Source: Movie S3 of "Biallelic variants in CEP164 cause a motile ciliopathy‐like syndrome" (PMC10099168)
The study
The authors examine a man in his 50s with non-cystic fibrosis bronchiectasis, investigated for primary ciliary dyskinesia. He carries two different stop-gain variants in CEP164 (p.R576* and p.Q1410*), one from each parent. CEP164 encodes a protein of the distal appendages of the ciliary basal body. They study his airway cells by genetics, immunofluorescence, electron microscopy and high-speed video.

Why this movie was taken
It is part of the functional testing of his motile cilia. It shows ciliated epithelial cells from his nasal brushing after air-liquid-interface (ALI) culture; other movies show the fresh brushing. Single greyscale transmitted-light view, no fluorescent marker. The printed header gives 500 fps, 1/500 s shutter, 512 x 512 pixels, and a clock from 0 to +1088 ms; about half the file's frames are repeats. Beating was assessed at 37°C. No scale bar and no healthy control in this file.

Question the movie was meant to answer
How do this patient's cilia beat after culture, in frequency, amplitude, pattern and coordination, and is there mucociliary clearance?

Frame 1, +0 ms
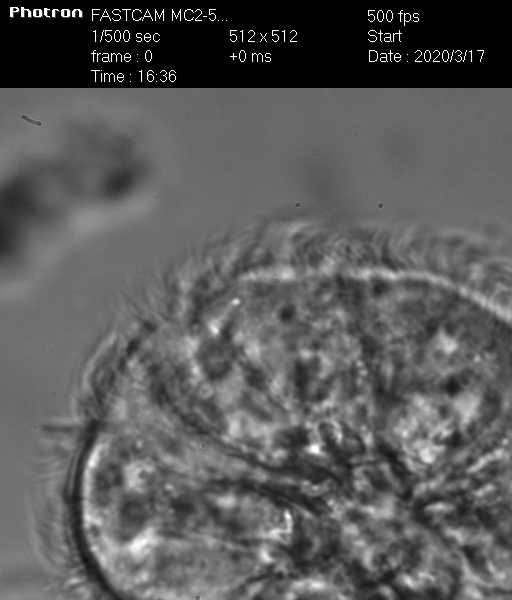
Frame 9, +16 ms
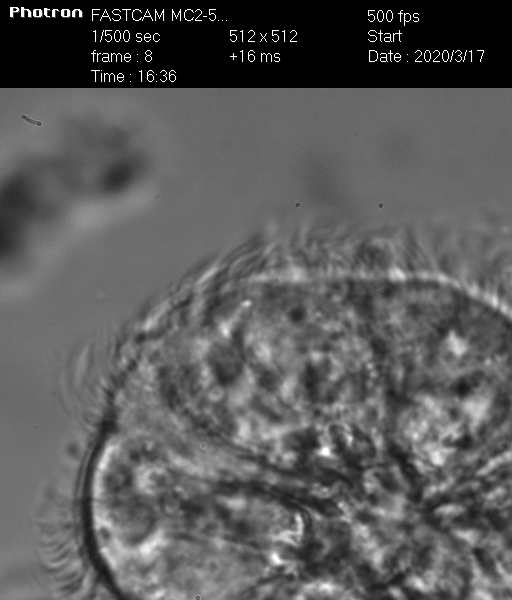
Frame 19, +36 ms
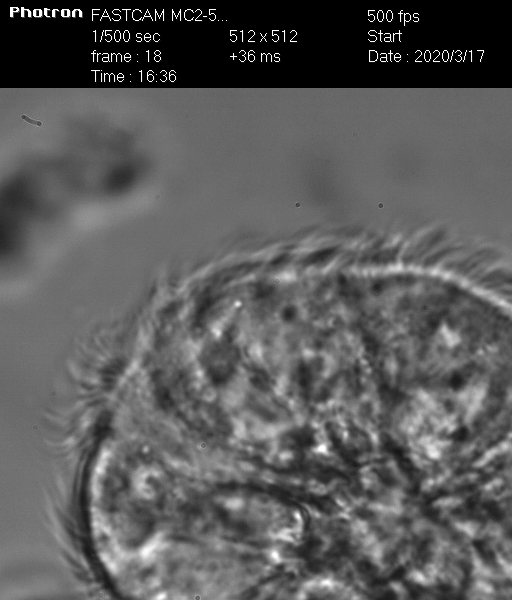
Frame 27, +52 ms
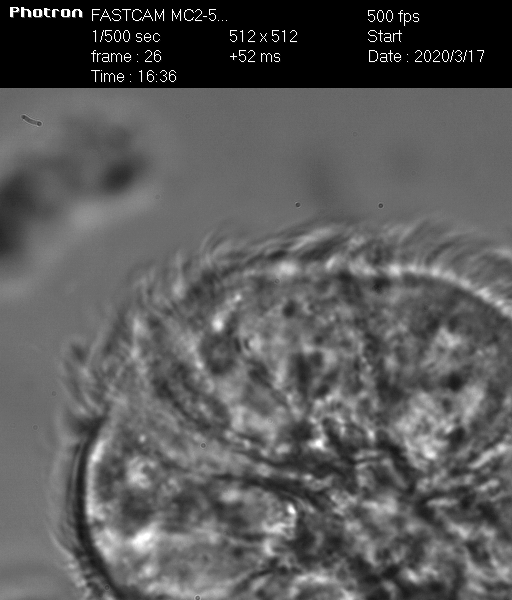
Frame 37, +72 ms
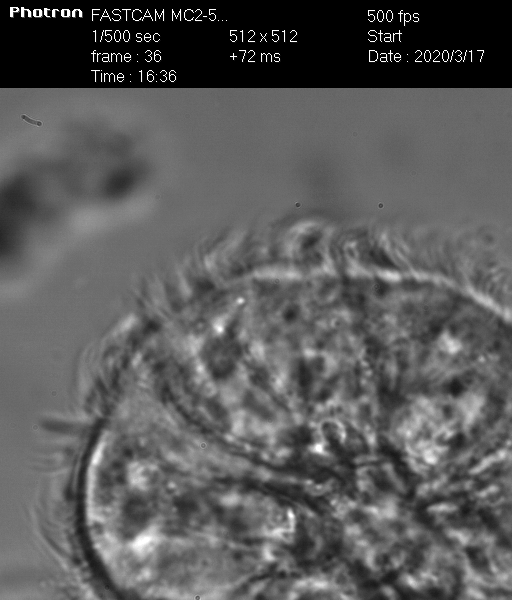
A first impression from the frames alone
The lower-left cell's rocking suggests an additional, slower oscillator not among the three measured tufts. Seen: in the kymograph, large rocking recurs around frames 60-150, 245-300, 360-410 and 485-520. High-amplitude centres are therefore roughly 200-350 ms apart, read by eye. Within these bursts successive crests (about frames 28, 70, 107, 149; 257, 297; 365, 406) lie about 74-84 ms apart, mostly longer than the 73-74 ms of the upper cells and longer than the 65-68 ms of the shoulder and junction tufts. Established: two forces of different frequency give an envelope at their difference frequency, and near its maximum the combined rhythm lies between the two. Inference: the measured rates (13.6, 14.6, about 15.5 Hz) predict envelopes of about 0.5-1 s and burst intervals no longer than 74 ms, so they fit poorly. A patch near 10-11 Hz, out of focus or on an unseen face, would explain both features. It would mean that frequency read from visible tufts misses slower cilia. Crest times carry a few frames of error, and nonlinear tethering is an alternative.

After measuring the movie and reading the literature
Cell clump rocks partly at a slower rhythm
In one short film of one clump of cultured airway cells, the clump rocks mainly at the rate of the cilia seen at its edge but also at about 10 times per second, and a blurred area near the edge flickers at a similar slow rate, although it is not shown that this area causes the rocking.

The cause is not established: the test linking a slow ciliary patch to the rocking came out unsupportive, and only one clump, for 1.09 s, could be measured.

A free clump of cultured airway cells is pushed about by its own cilia. The first reader saw the lower-left cell rock in bursts and proposed unseen cilia near 10-11 Hz. Tracking confirms the crest times and finds a second rhythm: up-down motion peaks at 13.5 and 9.8 Hz. The slow peak is in 10 of 10 lower-left patches and 65 of 78 patches across the clump, though in only 20 of 78 for sideways motion. The cell is not an independent rocker: one rigid motion explains 98% of displacement. The kymograph shows up-down, not side-to-side, motion.

The reader's burst argument does not hold as stated. Three steady rates fit badly, but cilia are not steady. The measured phases of six visible tufts reproduce the envelope at r 0.84 with three of the bursts and no slow term, although random tuft-like phases can reach 0.81 in 5% of trials. The spectral argument is stronger: the same tufts leave 86-90% of the 8.8-10.8 Hz power unexplained and almost none near 13.6 Hz. Adding 9.9 Hz improves the fit where control rates do not. Tuft irregularity of 1.5-7.8% is too small, in surrogates, to imitate the peak. Mixing of rates remains possible.

With clump motion removed, all six tuft regions lead at 13.6-15.0 Hz. A blurred zone inside the shoulder and junction margin flickers at 9.3-9.4 Hz with a harmonic; it holds all of the strongest 1% of 9.5 Hz pixels, and 10 dark events recur 90-116 ms apart. Out-of-focus cilia are a natural reading, but none is resolved, and one of three hot spots lacks the peak in the first half. Location and approximate rate fit a driver; the exact rate (9.4 against 9.9-10.1 Hz) and timing do not confirm it.

The two fresh-brushing films barely move, so the rocking cannot be tested there. The paper gives a single 14.5 Hz and, in what I read, no rocking or second rate. Several rates in one stabilised brushing sample and cilia-spun clumps are published. What is left is a modest new case: a slower component in the rocking that margin scoring did not report. With no healthy control, nothing ties it to CEP164.

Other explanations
1. Visible tufts alone. As steady rates: poor. As real irregular phases: they account for much of the motion and three of the bursts (R2 0.81, envelope r 0.84), but leave 86-90% of the 8.8-10.8 Hz power. Measured tuft cycle CV is 1.5-7.8%; jitter surrogates reach the lower-left peak in 0 of 3000 at 5% and 0.3% at 10%, and the clump-y peak in 0 of 3000 at both. For the slow peak, about 10%; for the bursts, about 50%.
2. Nonlinear tether or mixing. Against: sum and double-frequency peaks are only 1-2% of the main one in lower-left y, while the slow peak is 34% there and the largest in some patches. For: 2 x 11.8 - 13.7 = 9.9 Hz, a 3:2 relation of 14.1 to 9.4 Hz and a weak 4.7 Hz peak in the junction cannot be separated in 1.1 s. About 12%.
3. Slow drive from an out-of-frame or opposite face, not the hot spot: open, about 25%, and compatible with the general claim.
4. Stage vibration: unlikely (under 3%); 9.9 Hz amplitude is non-uniform and several px. Against my reading: small peaks near 10, 11 and 13 Hz also occur in the nearly still bodies of both other movies, with total motion of only 0.4-0.6 px.
5. Hot spot is registration error: about 10%; it is localised, survives regression and has a harmonic, but individual cilia are not resolved.
Separate debris also moves at 9.2 and 12.2 Hz: fits shared fluid forcing, not proof.

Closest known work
Nearest: PMC4518898 (opened, full abstract): nasal brushing movies stabilised by rigid transforms, frequency per region, 'variety of frequencies we can observe on a single sample'. Same: body-motion correction and several rates in one sample. Differs: the motion is discarded, not read as a signal.
PMC5364668 (opened, passages): healthy nasal spheroids may be spun by their cilia. Same: cilia move the clump. Differs: continuous rotation, no rocking spectrum.
PMC10394421 (opened, passages): frequency maps and distributions in en-face cultures; no clump motion.
PMC3934921 (opened, passages): ALI reanalysis including Southampton; mean frequency from edge strips; cites rotating clusters.
Left as new: only that the rocking spectrum of one clump contains a rate absent as the leading rate of its in-focus tufts.

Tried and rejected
Event timing of the patch against body motion: not better than shuffled intervals. The burst envelope as proof of a slow oscillator: rejected, since real visible-tuft phases give three of the bursts. Band coherence of tufts with body motion: 0.59-0.76 everywhere, uninformative at about two degrees of freedom. Rotation centres for 11.8 and 16 Hz: unstable between halves. Close-frequency sine fits ran away. The best single sine added to the three rates for lower-left y was 12.7 Hz, not 9.8, which probably absorbs amplitude change in the main rhythm. Unstabilised frequency map: contaminated by body motion.

